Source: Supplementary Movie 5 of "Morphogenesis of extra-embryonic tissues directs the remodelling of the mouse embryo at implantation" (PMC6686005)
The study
The authors film live mouse embryos, and use inhibitors in some experiments, to study how the embryo changes shape around implantation. The blastocyst has an epiblast, a primitive endoderm and an outer trophectoderm. The polar trophectoderm covers the epiblast; the mural trophectoderm surrounds the cavity.

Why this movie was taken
To follow the trophectoderm over time in a blastocyst recovered from the mother at the time of implantation (E4.5) and cultured outside her. No inhibitor is mentioned. The embryo carries Lifeact-GFP, which labels filamentous actin and so helps show cell outlines; it is displayed in cyan on black. Single panel, one frame every 5 min, 224 time points (about 18.6 h). No clock, scale bar or labels are seen in the first and last frames. The tissues are not marked there, and the embryo's orientation and whether frames are single planes or projections are not stated.

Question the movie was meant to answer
How do the polar trophectoderm, and the region where it meets the mural trophectoderm, behave over time in culture?

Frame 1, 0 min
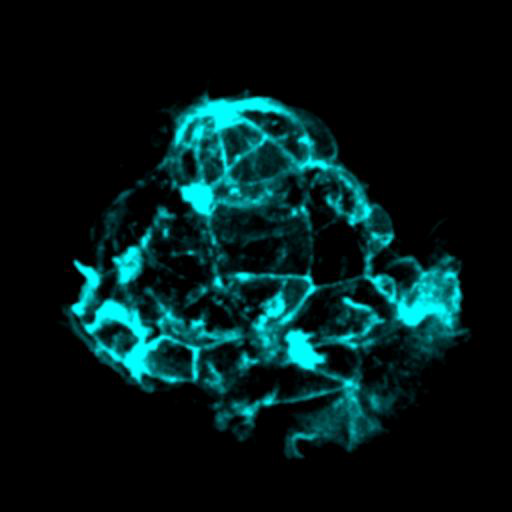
This is an implantation-stage blastocyst, in which the outer trophectoderm is one continuous epithelium with two fates. Epiblast signals, FGF4 among them, keep the polar trophectoderm proliferating, whereas mural cells, out of reach of those signals, leave the mitotic cycle, enlarge into giant cells and become adhesive and invasive. Because both share one sheet joined by actin-lined junctions, a shape change in the polar cells must pull on, or be accommodated by, their mural neighbours. The movie asks how the polar tissue and that boundary behave without the uterus.

Lifeact-GFP already shows two kinds of tissue. At one end, small, closely packed wedge-shaped cells form a dome with dense F-actin over its crest, and on one flank a faint, thin contour runs outside their bright border. This end is probably the embryonic pole: a thin polar trophectoderm stretched over inner cells, with the wedge-shaped cells perhaps lying beneath it, though no lineage marker confirms either. In other work the polar trophectoderm is squamous at this stage [PMC7816124]. Broad polygonal cells with thin junctional actin flank and underlie the dome, as expected of stretched mural cells. The outline narrows where the two meet, plausibly the polar–mural boundary. At the opposite end, cells extend fan-shaped, actin-rich sheets, suggesting that mural trophoblast is already motile and perhaps attaching to the dish. The crest's F-actin could be contractile cortex or overlapping membranes at the curved edge; one frame cannot show tension.

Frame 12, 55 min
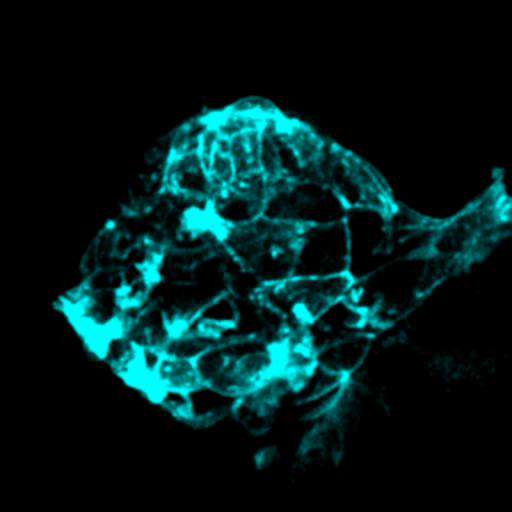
The mural trophoblast is putting the sheet under directional load: one cell, or small group, on the flank crawls away and seems to drag its neighbours along. Its actin-rich ruffled sheet has become a long arm leaving the field, with F-actin aligned along it, suggesting traction against an attachment, probably the dish. The flank below the dome is drawn into a taut, concave edge, and a mural cell vertex shifts steadily toward the arm while the bright actin patch near the dome's base barely moves, so the cells between seem stretched rather than simply carried along. Slight rotation could contribute.

The notch on that side of the dome flattens, so the presumed polar–mural boundary looks pulled open. From about 50 min one cell on the crest shows as a flat, lens-shaped bulge outside the rest, as expected of a squamous polar trophectoderm cell; the small, narrow outlines multiplying beneath it are then more likely inner cells coming into view than surface cells constricting. I see no clear division. Elsewhere, mural actin patches flare and fade within about 10–20 minutes, more like transient ruffling or cortical contraction than stable adhesions, and the lower fan narrows, so protrusion is not a net advance everywhere.

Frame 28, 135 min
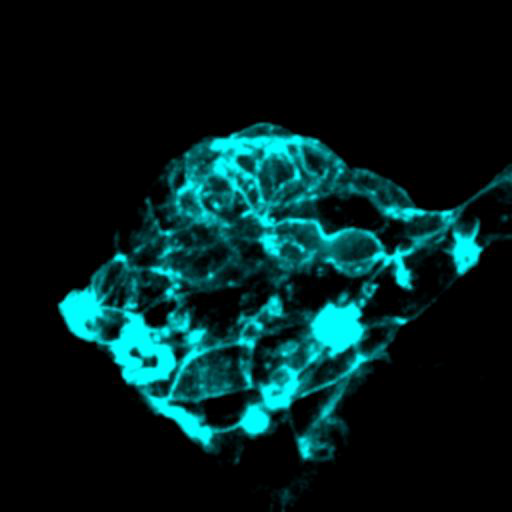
A cell in the stretched sheet just below the dome is dividing. Its cortex thickens from about 95 min and its cytoplasmic Lifeact signal rises as it smooths into an ellipse. By 135 min a deep constriction, probably a cytokinetic furrow, splits it into two lobes lying along the line of pull toward the arm. Division along the stretched axis is common in epithelia under tension, though one case cannot show tension oriented it. Mitosis here suggests that this cell is polar-derived or recently left the polar region, since mural cells normally stop dividing.

The dome's base now moves toward the arm, especially after 80 min, while the opposite tip stays put, so strain has spread across the sheet. The basal actin patch shrinks to a node where narrow dome outlines converge, and the dome shortens, possibly partly by tilting. The flank notch has returned, so the boundary's earlier opening did not last. One mural cell's ruffles flare around 110 min, then clear, while a rounder patch nearby persists.

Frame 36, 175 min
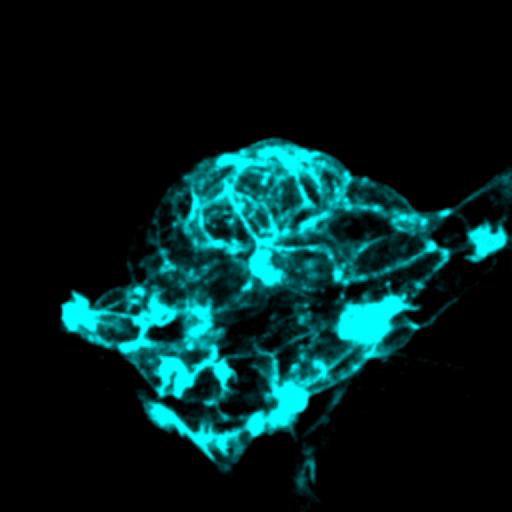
Cytokinesis finishes by about 150 min: the cleft closes into a continuous junction between two daughters, and their cytoplasmic Lifeact signal falls to that of their neighbours. The sheet therefore gains a cell without visibly opening its outline. The daughters then diverge. The one nearer the arm lengthens into a spindle along the line of pull, mostly by 155–160 min, while its sister beside the actin node stays rounder. Stretch between arm and node could explain this, as could unequal post-mitotic spreading.

The node's earlier shrinkage did not last: F-actin builds up again from 140 min, mainly on the mural side of the point where narrow dome outlines converge. This could be a contractile junction cluster, or ruffling by an adjacent cell. The dome looks rounder and no shorter, so its earlier shortening was not progressive; tilting could contribute.

Mural ruffling continues cell by cell. One polygonal cell keeps its outline through 170 min while patches reorganise beside it, then bright actin folds overlie its border at 175 min. The lower fan thins to a strand, suggesting retraction.

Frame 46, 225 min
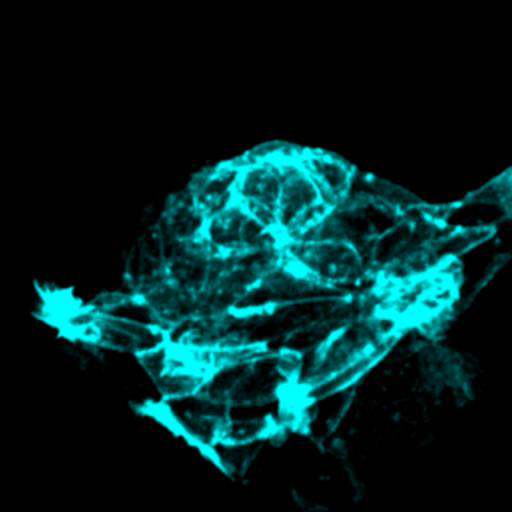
The mural epithelium is now being stretched between two protrusive ends. On the arm side, a compact actin patch opens from about 215 min into a broad, lacy ruffling sheet, with a faint lamella beyond it, while the neighbouring vertex moves toward the arm, mostly after 200 min. The opposite fan, which earlier held its position, surges outward after 215 min. Between them, a rounded mural cell becomes lens-shaped by 200 min, and straight actin-rich junctions form along the same axis. Opposing traction on the dish would explain this, although F-actin alignment does not measure tension.

The bright "node" now looks like two structures: its mural-side patch separates from the dome's convergence point from about 200 min, shrinks, then becomes a streak. At the convergence point, F-actin strengthens by 225 min where wedge-shaped cells meet. These cells lie beneath a thin outer contour and meet on the side away from it, so their grouping is more likely an inner-cell arrangement than apical constriction of polar trophectoderm, whose apical surface faces outward; overlapping membranes could also produce it. The dome keeps its depth, so the stretching has not thinned it. The lower mural ruffle flares around 185–190 min, then contracts.

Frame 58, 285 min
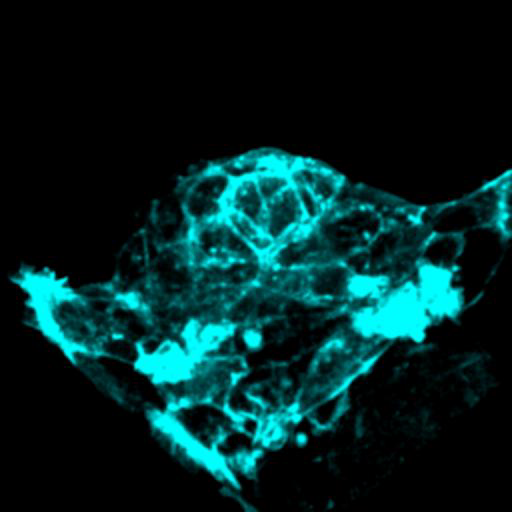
The mural trophoblast widens its hold at the edge opposite the arm instead of simply pulling in one direction. The compact fan there spreads, mostly after 255 min, into a broad, spiky actin-rich front, and a faint thin sheet comes to span the gap between it and the persistent actin bar along the lower edge. A lamella spreading on the dish would explain this. On the arm side, the lacy ruffle condenses into dense clumps, and the nearby pointed cell tip draws back after 275 min, so the stretch is not steadily increasing.

Within the sheet, actin patches flare, split and reform within 10–20 minutes. The compact lower patch opens into looping folds, consistent with surface ruffling, perhaps with some macropinocytosis.

The dome is separating into two layers. An actin-rich border now encloses the wedge-shaped inner cluster, whose point lies deeper below the crest, about 10% further than at 225 min. Outside that border, on the flank opposite the arm, a surface cell opens from a dark slit into an oval, a first sign that the thin polar layer may be deepening, although tilting could also reveal it. F-actin at the convergence point weakens, so its strengthening at 225 min was not the start of a sustained build-up.

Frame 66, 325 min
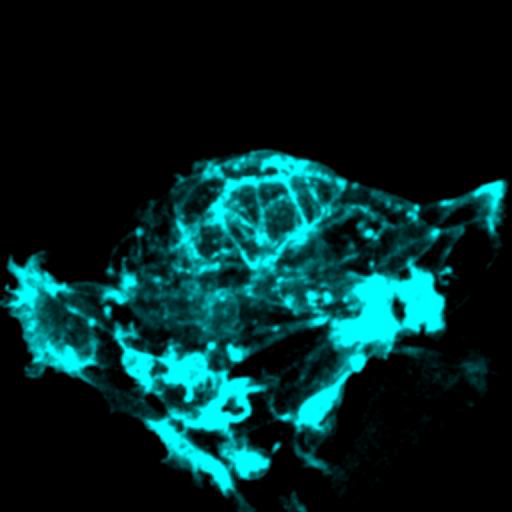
The mural trophoblast is shifting its hold on the surroundings: the arm lets go while the opposite edge advances. The arm ran out of the field until about 310 min, but by 320–325 min its blunt, actin-rich tip has drawn back into view and the fine strand below it has faded, as expected if an adhesion failed or the rear contracted. Meanwhile the opposite fan flattens into a wide sheet fringed with spikes, probably a lamella spreading on the dish.

Below the dome, straight actin cables converge on the arm-side clump from about 305 min, so this clump may now be an inner anchor or contractile focus. The lower mural cells seem to be losing contact: folds bridging them to the spindle-shaped cell disappear, a dark gap widens, and that cell's end shortens and thickens with F-actin by 325 min. Ring-like ruffles at 300 min vanish within 10 minutes, supporting macropinocytosis without proving it; a small, round, actin-rimmed body that appears beside them by 315 min stays, more like a bleb or cell fragment.

The polar surface layer starts to thicken at the crest. From about 300 min a dark cell interior opens between the outer membrane and the actin-rich border of the inner cluster, and the flank cell beside it rounds up. The dome deepens by about another 10%, with no sign of apical constriction.

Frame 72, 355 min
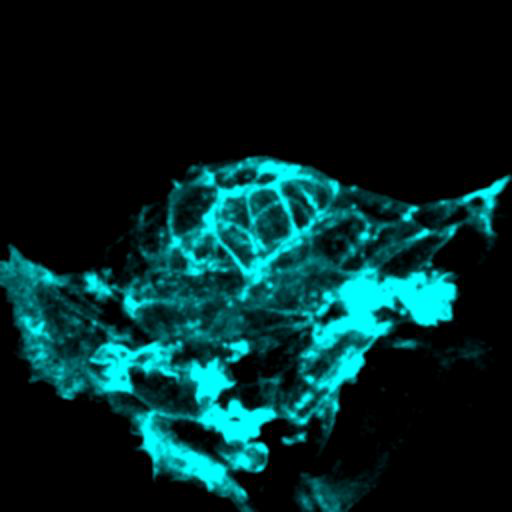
The mural trophoblast is turning its opposite-edge protrusion into a broad, spread lamella. The fan's dense spikes flatten, mostly by 340 min, into a thinner sheet that extends past the field edge, and faint straight filaments inside it by 355 min suggest that it is gaining traction on the dish. The arm's release was partial or temporary: its tip stays in view until about 350 min, then sharpens and reaches outward again.

Inside the sheet, actin ruffles gather into one mass by 335–345 min, exposing a polygonal cell's intact junctions, then divide into two as lacy folds form at that cell's corner. The spindle-shaped cell's thick end clears into parallel fibres, consistent with respreading. A fine strand at 345–350 min joins it to the lower ruffles, so the contact loss I inferred was incomplete or reversible.

The polar layer keeps deepening: the crest cell's dark interior becomes continuous beneath the surface, and the flank cell opposite the arm swells into a large oval. The convergence point of the inner cluster looks crisper again, with no sustained constriction evident.

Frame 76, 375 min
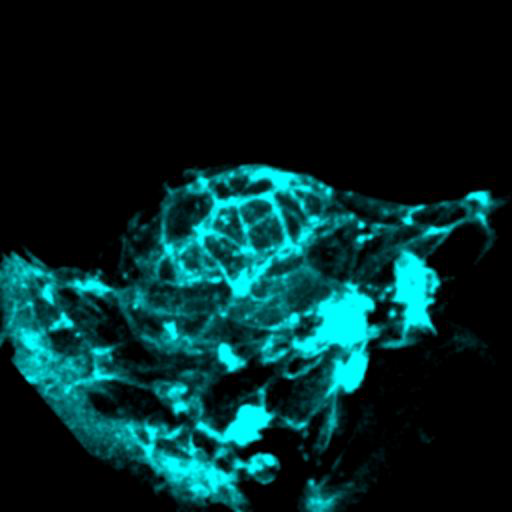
The mural trophoblast now favours the edge opposite the arm, where two separate protrusions become one broad adhesive front. From 360 to 370 min, lamella fills the notch between the fan and the lower actin bar. This speed fits actin-driven spreading on the dish; the straight outer margin is the image limit, so its true reach is unknown. Behind it, a dense ruffle peaks at 360–365 min, opens into rings at 370 min and disperses by 375 min, leaving thin borders around a polygonal mural cell. Ruffling may have supplied membrane or actin for spreading, but this is only a timing match.

The arm's renewed outreach fails: its tip blunts by 360 min and draws back. The spindle-shaped cell's parallel fibres also collapse into a clump by 365–370 min, so its respreading was brief.

The polar layer now reads as a distinct row: the crest cell is clearly deeper than at 300 min, and a large rounded neighbour sits on the flank opposite the arm. Thickening of the polar trophectoderm from flat to taller cells would look like this. The outer outline still sinks toward the arm-side flank, so the cells deepen without the dome bulging outward. F-actin thickens at the inner convergence point, but similar build-ups have reversed before.

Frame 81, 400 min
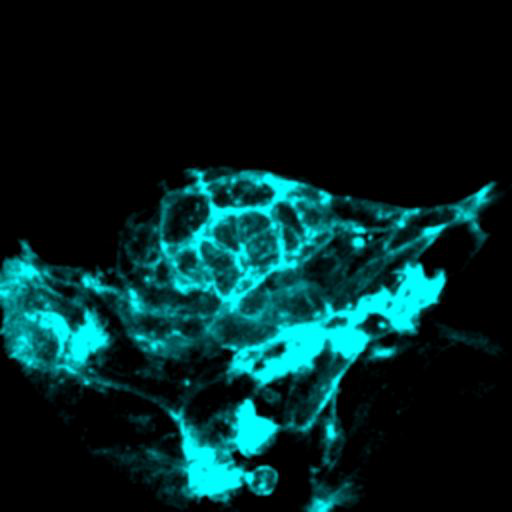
The mural trophoblast gives up the broad front it had just formed opposite the arm. From 380 to 390 min the lamella between the fan and the lower actin bar fades, and its actin gathers into two foci: a fan with a curved actin band and a dense lower clump. A smooth, inward-curving actin cable now links them, as expected of a contractile edge held between two adhesions. Faint fibres persist outside it, so some membrane may remain spread but thin. The merged front at 375 min was therefore transient.

On the arm side, the tip sharpens and reaches outward again, most at 390 min. Separate ruffling masses elongate and join into a band along the arm's axis by 395–400 min, while the cell below regains a straight, actin-lined edge, consistent with renewed traction.

The polar cells have become block-shaped. Two broad, dark cells sit side by side over the inner cluster, separated from it by a thick actin-rich border, and the crest cell is roughly twice as deep as at 300 min. Gradual deepening since then argues for real growth in cell height, although eased stretch or a slow change in viewing depth could contribute. The actin at the inner convergence point drops by 380 min, another reversible build-up.

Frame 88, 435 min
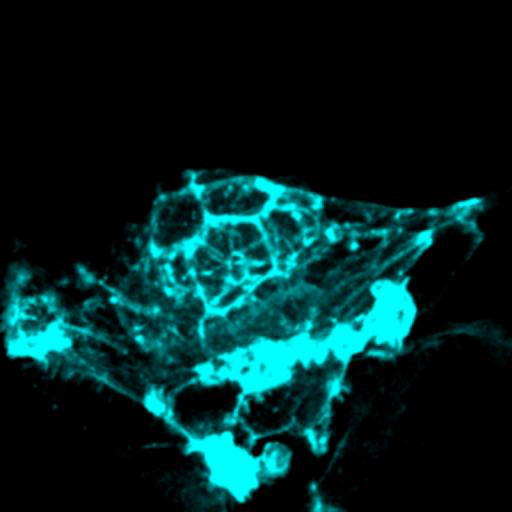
Cells inside the dome are arranging into a rosette: rounded outlines at 400 min give way, clearest from 420 min, to wedges meeting at a central actin focus inside a thicker actin border. The row of deep surface cells lies outside that border, so the rosette is probably epiblast and the outer row polar trophectoderm, although neither is marked. In other mouse embryos, epiblast cells become wedge-shaped and form such rosettes around implantation, by actomyosin constriction of their inner ends [PMC3991392]. A deeper layer coming into view could also contribute. The polar row itself deepens slightly further.

The mural sheet shifts away from the arm. The arm tip draws back slightly, its clump rounds and retreats, and the dome's lower convergence point moves the opposite way, so the renewed outreach produced no lasting gain. Opposite the arm, the fan compacts while the inward-curving cable straightens around a small new focus, consistent with tightening or a new anchor.

By 410 min the two lower ruffles merge, exposing intact junctions between polygonal cells. The long ruffling band persists throughout, outlasting earlier flares.

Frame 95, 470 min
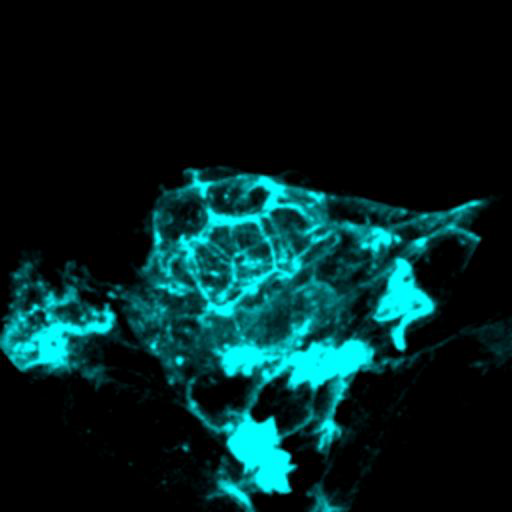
The mural sheet loses its hold on the edge opposite the arm. The actin cable linking the fan to the lower cells thins from 440 min and is gone by about 460 min, along with the small focus on it. The sheet's margin draws inward, leaving a dark gap beside the fan, and the neighbouring polygonal cell narrows as its outer border becomes curved. Adhesion failure followed by recoil would explain this; the earlier straightening therefore led to no lasting anchor. The fan opens into lacy ruffles, still protrusive but joined to the sheet by little visible actin.

On the arm side, the long ruffling band breaks from its terminal clump, partly at 440 min and clearly by 460–465 min, while the clump opens into a ring, then folds. The straight fibres beneath the dome also fade by 470 min, suggesting reduced tension, although the arm tip holds.

The dome keeps its height and actin-rich border, but its rosette becomes less symmetrical and its central focus less distinct, through cell rearrangement or a depth change.

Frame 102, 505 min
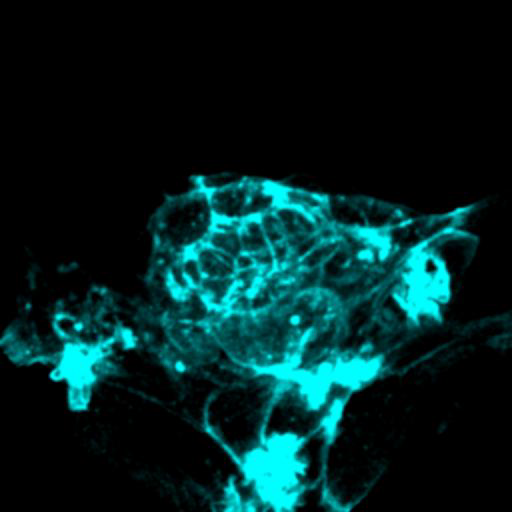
The mural trophoblast swings its traction back toward the arm as the opposite fan withdraws. That fan keeps its lacy ruffles until about 495 min, then collapses inward into a dense clump with a short new projection, leaving faint remnants behind; a fine strand still runs from it to the lower cells, so detachment is incomplete. On the arm side, the ruffling clump folds through rings and shifts outward, while straight fibres reappear behind it and a thin, fibrous lamella below it holds its reach to the field edge. The fibre loss at 470 min was therefore temporary.

One end of the long ruffling band shrinks after 480 min and clears by 495 min, exposing the smooth, actin-lined border of a large oval cell or compartment. Bright spots inside could be endocytic vesicles. The spindle-shaped cell's frayed end regains a continuous strand to the lower anchor.

Beneath the polar row, the thick lower border fragments and the rosette gives way to many small outlines by 500–505 min, through rearrangement or a depth change. The two broad polar cells above barely alter, so the change is confined to the inner cluster. At the arm-side shoulder, where polar and mural cells presumably meet, a thin-walled cell begins to swell.

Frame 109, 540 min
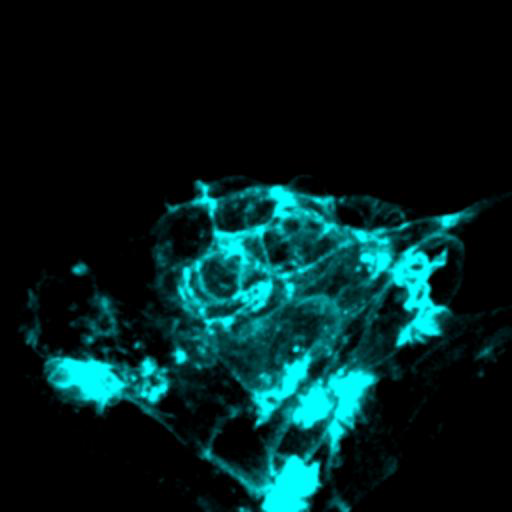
The mural trophoblast reorganises its actin along the arm's axis. Until about 520 min one dense band crosses the lower sheet. It notches by 530 min and splits by 535–540 min into separate oblique patches, in line with straight fibres running toward the arm. Load along that axis could align them, though simple ruffle turnover could also break the band. The arm-side clump unravels into a lacy chain inside a rounding, thin-walled lobe, while the fibrous lamella below keeps the reach to the field edge that it already had, so the arm's hold is maintained rather than visibly extended.

The opposite fan keeps withdrawing: its short projection is lost by 520 min and its outer edge retreats. Yet its fine strand to the lower cells becomes a firmer, straight actin cable, so this side is still tethered and perhaps under tension.

Inside the dome, beneath the polar row, a rounded cell outlined by 515 min becomes wrapped in concentric actin bands by 535–540 min, with a second region beside it. Mitotic rounding or a depth change could explain this; I see no furrow. The broad polar cells persist, and the thin-walled cell at the arm-side shoulder bulges further.

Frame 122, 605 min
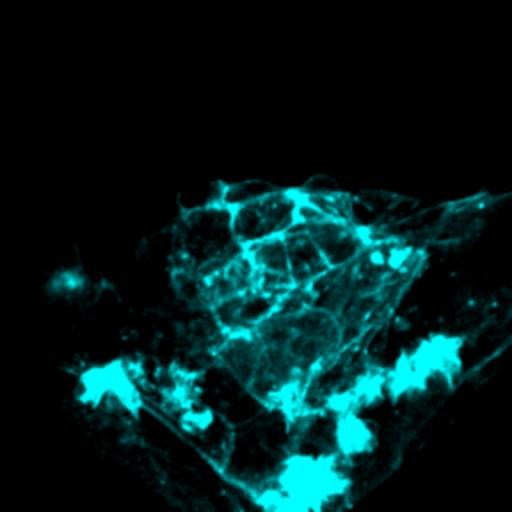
The mural trophoblast consolidates its scattered ruffles into one protrusive front on the arm side. From 550 to 570 min the arm-side chain breaks up and its lower part draws toward the oblique patches, which rejoin it by 570–585 min. The new band then extends outward through 605 min, so the split at 540 min was transient. Meanwhile a thin, rounded lobe beside the arm swells until about 560 min, then fades by 585–595 min, leaving a dark gap bordered by straight fibres converging on an actin node. Retraction or collapse of that lobe, leaving a contractile edge under load, would fit.

The opposite fan leaves isolated remnants behind but remains tethered by its cable. Most of the embryo shifts slightly toward the arm, through traction or drift.

Inside the dome, a bright actin mass flares beside the round cell at 545–560 min, and both give way to an actin meshwork by about 570 min without a visible furrow, weakening the case for mitosis. A second thin junction beside it, clear by 595 min, may reflect rearrangement, an unseen division or a depth change. The polar row stays deep, with thin-walled caps bulging from its outer surface, perhaps blebs or flattened overlying cells; its outer outline is now low and broad.

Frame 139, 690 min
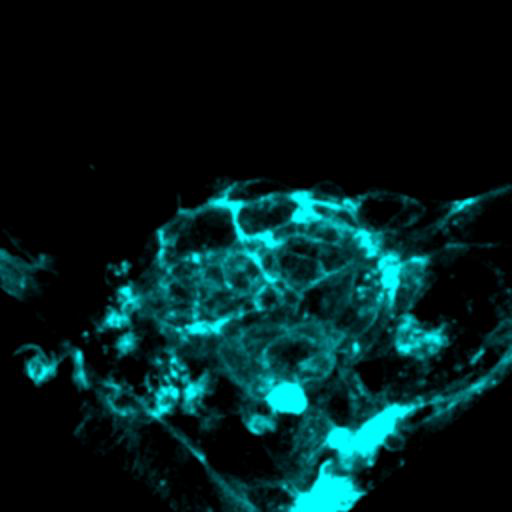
The mural trophoblast turns its arm-side ruffle into a long traction-like process. The band elongates through 635 min, then divides: its outer clump travels outward and leaves view by 675 min, while the inner clump stays behind, joined to the field edge by bundled actin fibres. The consolidated front at 605 min was therefore a transition to this stretched cable, which fits sustained pull against the dish.

Opposite the arm, the dense fan breaks up from 650 min. A strand reaches a new sheet at the field edge at 660–675 min, then disappears by 690 min as remnants curl inward, consistent with failed reattachment. Lacy rings in nearby cells could be macropinocytic ruffles.

The straight flank fibres below the dome fade by 690 min as its base shifts away from the arm. The dome broadens toward that side, mostly after 675 min, with little height loss; eased flank tension, tilting or depth could explain this. Round outlines inside it give way to a fine mesh, so no stable rosette forms.

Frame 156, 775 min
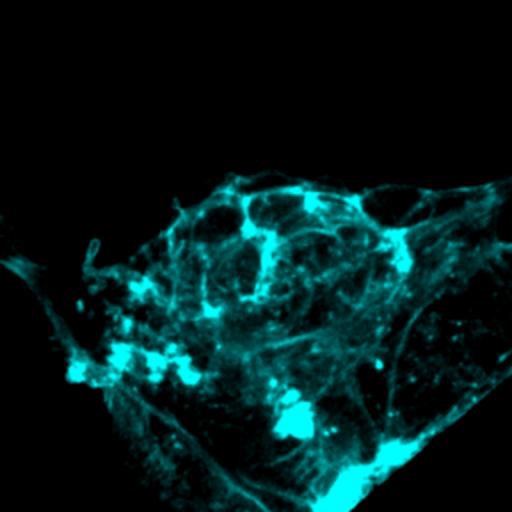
The mural trophoblast rebuilds tension on both sides of the dome. On the arm side, a ruffle flares beside the arm at 730 min and from 745 min gives way to parallel actin fibres, which by 775 min fan from a bright node at the dome's shoulder to the field edge. A thin-walled cell still fills the shoulder notch, and membrane beyond it runs to the arm, so the presumed polar–mural boundary is bridged and probably under pull. The two lower clumps fuse by about 745 min, but their straight outer margin is the image limit, not a loaded cell edge.

Opposite the arm, a lacy ruffle peaks at 730–745 min and disperses, while a smooth, inward-curving actin edge links the lower cells to the field edge by 760 min and thickens. The failed reattachment at 690 min was therefore only temporary.

The oval compartment beneath the dome gives way to a straight fibre bundle by 745 min. Inside the dome, F-actin gathers into a thick bar running from the junction between the two broad polar cells to the dome's base, through contraction or overlapping membranes. The polar cells above remain deep and convex.

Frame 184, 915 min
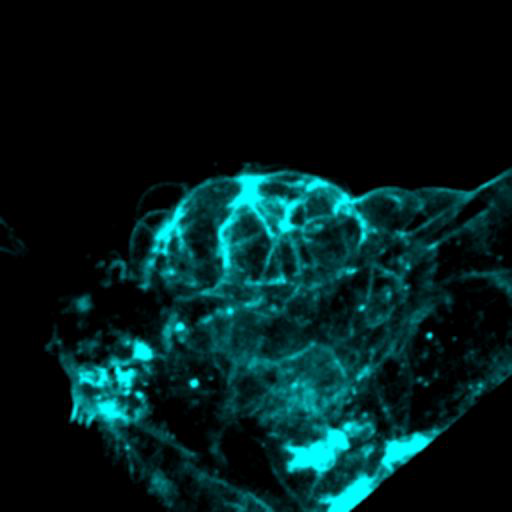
The polar end is reorganising around a strong actin focus at the crest. Until about 845 min a broad, deep cell still sits there beside a bright junction; it then narrows to a lens by 895–900 min and is barely resolved at 915 min, while the junction becomes the focus. The crest-to-base bar, curving beside a round outline until about 820 min, is replaced from 845 to 870 min by thick spokes bounding wedge-shaped cells whose narrow ends meet at the crest, and a tall cell opposite the arm now stretches from crest toward base. If these are polar trophectoderm, apical constriction with lengthening fits better than at earlier, deeper convergence points. The crest has not visibly folded inward, however, and the dome may instead have turned or the plane changed.

An actin line forms beneath the dome by 845 min and its flank opposite the arm steepens, so the presumed boundary looks pinched rather than pulled open. The arm-side shoulder node breaks up, and the membrane there bulges into lobes, suggesting eased stretch.

Opposite the arm, the mural tether is lost by 820 min. Ruffles curl into rings, then gather in a smaller, spiky margin by 915 min, consistent with retraction.

